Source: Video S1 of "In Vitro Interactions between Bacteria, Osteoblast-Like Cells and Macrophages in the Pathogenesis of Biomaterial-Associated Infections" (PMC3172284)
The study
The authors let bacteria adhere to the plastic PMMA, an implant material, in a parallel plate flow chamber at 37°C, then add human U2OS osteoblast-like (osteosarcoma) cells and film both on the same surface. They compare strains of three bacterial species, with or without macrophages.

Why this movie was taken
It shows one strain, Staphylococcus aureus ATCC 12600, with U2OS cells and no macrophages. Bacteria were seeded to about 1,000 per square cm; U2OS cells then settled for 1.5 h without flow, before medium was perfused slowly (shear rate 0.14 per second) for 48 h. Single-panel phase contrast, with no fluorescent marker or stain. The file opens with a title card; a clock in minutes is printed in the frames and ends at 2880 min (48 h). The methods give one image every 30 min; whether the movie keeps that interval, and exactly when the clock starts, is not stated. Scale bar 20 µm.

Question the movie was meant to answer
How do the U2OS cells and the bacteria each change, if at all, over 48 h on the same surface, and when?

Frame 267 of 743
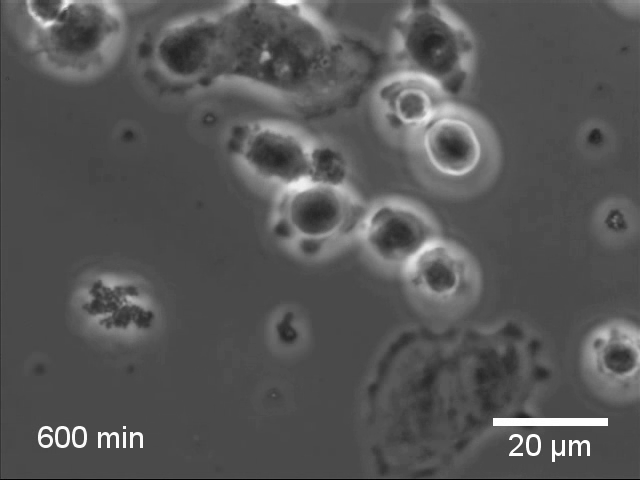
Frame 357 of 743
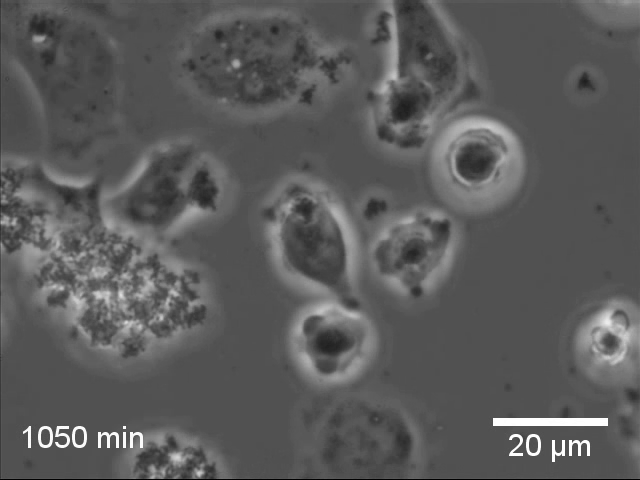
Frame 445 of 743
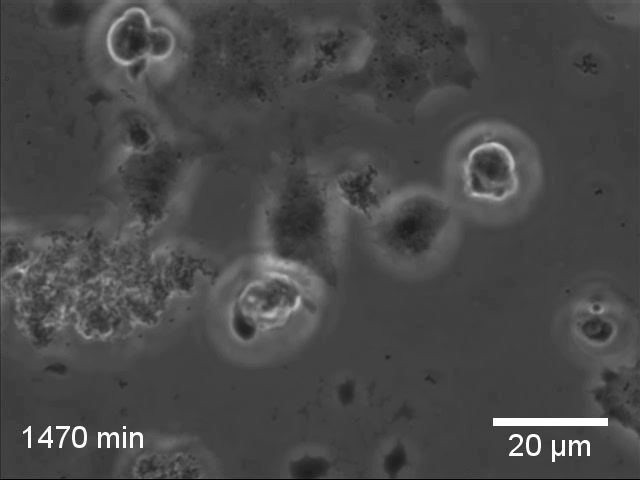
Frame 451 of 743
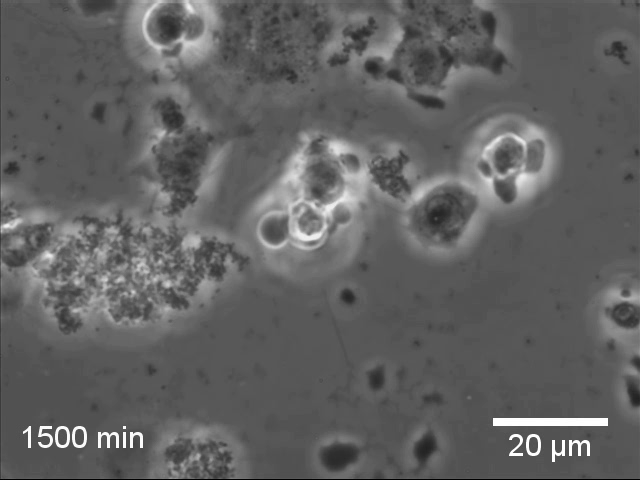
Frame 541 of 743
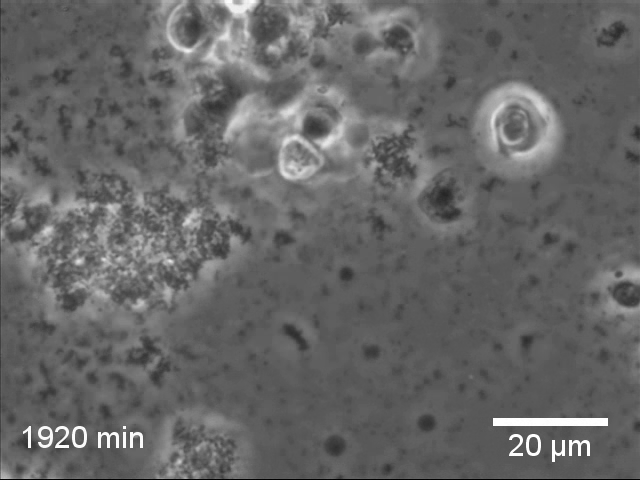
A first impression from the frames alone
A motile U2OS cell may carry a bacterial clump across the PMMA and leave it as a second colony. Seen: at 750 min a clump sits on one of the spread cells. At 840, 930 and 1020 min a clump of similar texture lies progressively farther toward the lower edge below the main colony, about 40-45 µm in total, while the main colony keeps its place. At 930 min a U2OS cell still underlies or adjoins it; later that cell is out of view but a colony remains there and persists to 2880 min. Inference: these are the same cocci, transported by cell crawling and then deposited. This would make the host cell a vehicle for spread over the implant surface before it becomes a victim. The notes record the clump on the cell, but not this route or its link to the lower colony.

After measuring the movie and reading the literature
One crawling cell appears to carry bacteria
In one event, a growing clump of Staphylococcus aureus moved about 40 micrometres together with a crawling human bone-like cell, but the movie does not show it being set down as a new colony on the plastic.

What could not be tested comes first: whether bacteria were laid on plastic. The carrier leaves the frame by 960 min, real images are about 60 clock minutes apart, nothing is stained, and flow direction is not given. The count is one clump on one cell.

The observed movement is real. From 660 min a bacterial clump overlies the left of two spread U2OS cells. From 780 to 960 min it travels about 38 µm left and down in hourly steps of 15, 14 and 10 µm, and about 46 µm by 1020 min, when the frame edge cuts it. A ring mark on the plastic drifted under 1 µm per hour until matching failed after 780 min, and the main colony's centre stayed within about 3 µm.

It moves with the cell. From 660 to 900 min the cell's left edge, read by eye, advances about 152 px and the clump 145 px. The gap widens and narrows between, so the clump also slid on the cell. A main lobe and satellite recur at 720-900 min and the textured area grows from 28 to 135 µm2, fitting one growing aggregate. Against this, all five clumps followed on plastic eventually disappear, so turnover is common. But none of the four seen repeatedly made a comparable step, and the one sizeable shift, 4 µm, was in the other direction.

The ending is doubtful. From 1020 to 1440 min the lower mass's visible edges wander by up to about 30 px, while from 1080 to 1380 min the main colony's texture hardly moves. Clipping and softer images blur this measurement. From 1500 min its right edge is fixed, which fits either a colony on plastic or a dead cell. Figure 1A-c is this same field, and one of its four cell-death arrows points at this mass. I therefore favour (inference, about 60%) bacteria still on the carrier's dying body. The 24 h still in Figure 5 shows rounded cells without obvious bacterial cover, which counts mildly against that.

The text read reports no carriage, and Figure 4 gives only counts. The other two movies cannot test it. The nearest work opened shows Neisseria microcolonies hitchhiking on neutrophils. What is left as new is one instance with S. aureus, a non-phagocytic bone-derived cell and implant plastic. Faster, wider imaging with labelled membranes and bacteria would settle both carriage and deposition.

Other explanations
1. Carried, then laid down as a colony on PMMA (the first reader's full claim): about 25%. For: nearly fixed after 1500 min. Against: position and outline unsteady at 1020-1440 min while the main colony held (rough, clipped edges), and the authors arrow it as cell death.
2. Loose clump moved by flow, or different clumps arriving and leaving: about 12%. For: all 5 plastic clumps followed eventually disappear, and one appears only at 600 min, so turnover is common. Against: none of 4 repeatedly seen plastic clumps made such a step, the only sizeable shift (4 µm) was the other way, the two-lobed form is retained at 720-900 min, and cell edge and clump advance equally over 240 min. Flow direction is not stated.
3. Stage drift or splicing: under 2%. The one frame jump (+30,-13 px) is at 1500 min and moves both masses.
4. Surface (retrograde) flow over the cell as well as crawling: compatible, suggested by the changing gap, not separable at 60 min.

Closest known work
PMC3174955 (passages opened), the nearest: Neisseria microcolonies hitchhike on the uropod of crawling neutrophils; a neutrophil removes a microcolony from an epithelial cell and transports it away, and microcolonies can detach again. Same: a microcolony bound to a crawling human cell is moved. Differs: bacterium, professional phagocyte, seconds to minutes, no implant plastic. Left as new: one instance with S. aureus, a non-phagocytic bone-derived cell and PMMA, with growth during carriage.
PMC5299216 (abstract only): beads on fibroblast lamellipodia carried rearward by actin polymerization. Same: surface cargo moves. Differs: beads, not the whole cell's travel.
PMC8388712 (abstract only): S. aureus biofilms from free-floating aggregates on titanium under shear. Same: aggregates seed a surface. Differs: no host cell.
PMC8524341 (abstract only): S. aureus binds osteoblasts via fibronectin and integrin. Same: attachment. Differs: no transport.
PMC3172284 (source, opened): end point only.

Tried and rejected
Dark-pixel thresholding failed on the bright main colony (near-zero dark area at several times); texture was used instead. Ring-mark matching failed after 780 min (scores 0.2-0.5). Main-colony matching was poor at 1020-1080 min (0.2-0.37) because the colony changed shape, so that hour is not used as a reference. Template matching of the lower mass was inconsistent at the frame edge, and boxes in a check were contaminated by clock text; text-free columns were used. Right-edge clump identity after 780 min in a check is unreliable (the tracker jumped to a smaller spot). A clump near a chain cell at 780-1140 min looked like a rightward counter-example, but another plastic clump lies in its path, so it was not counted. Pickup from the 600 min plastic clump, about 20 µm from the 660 min position, could not be shown.

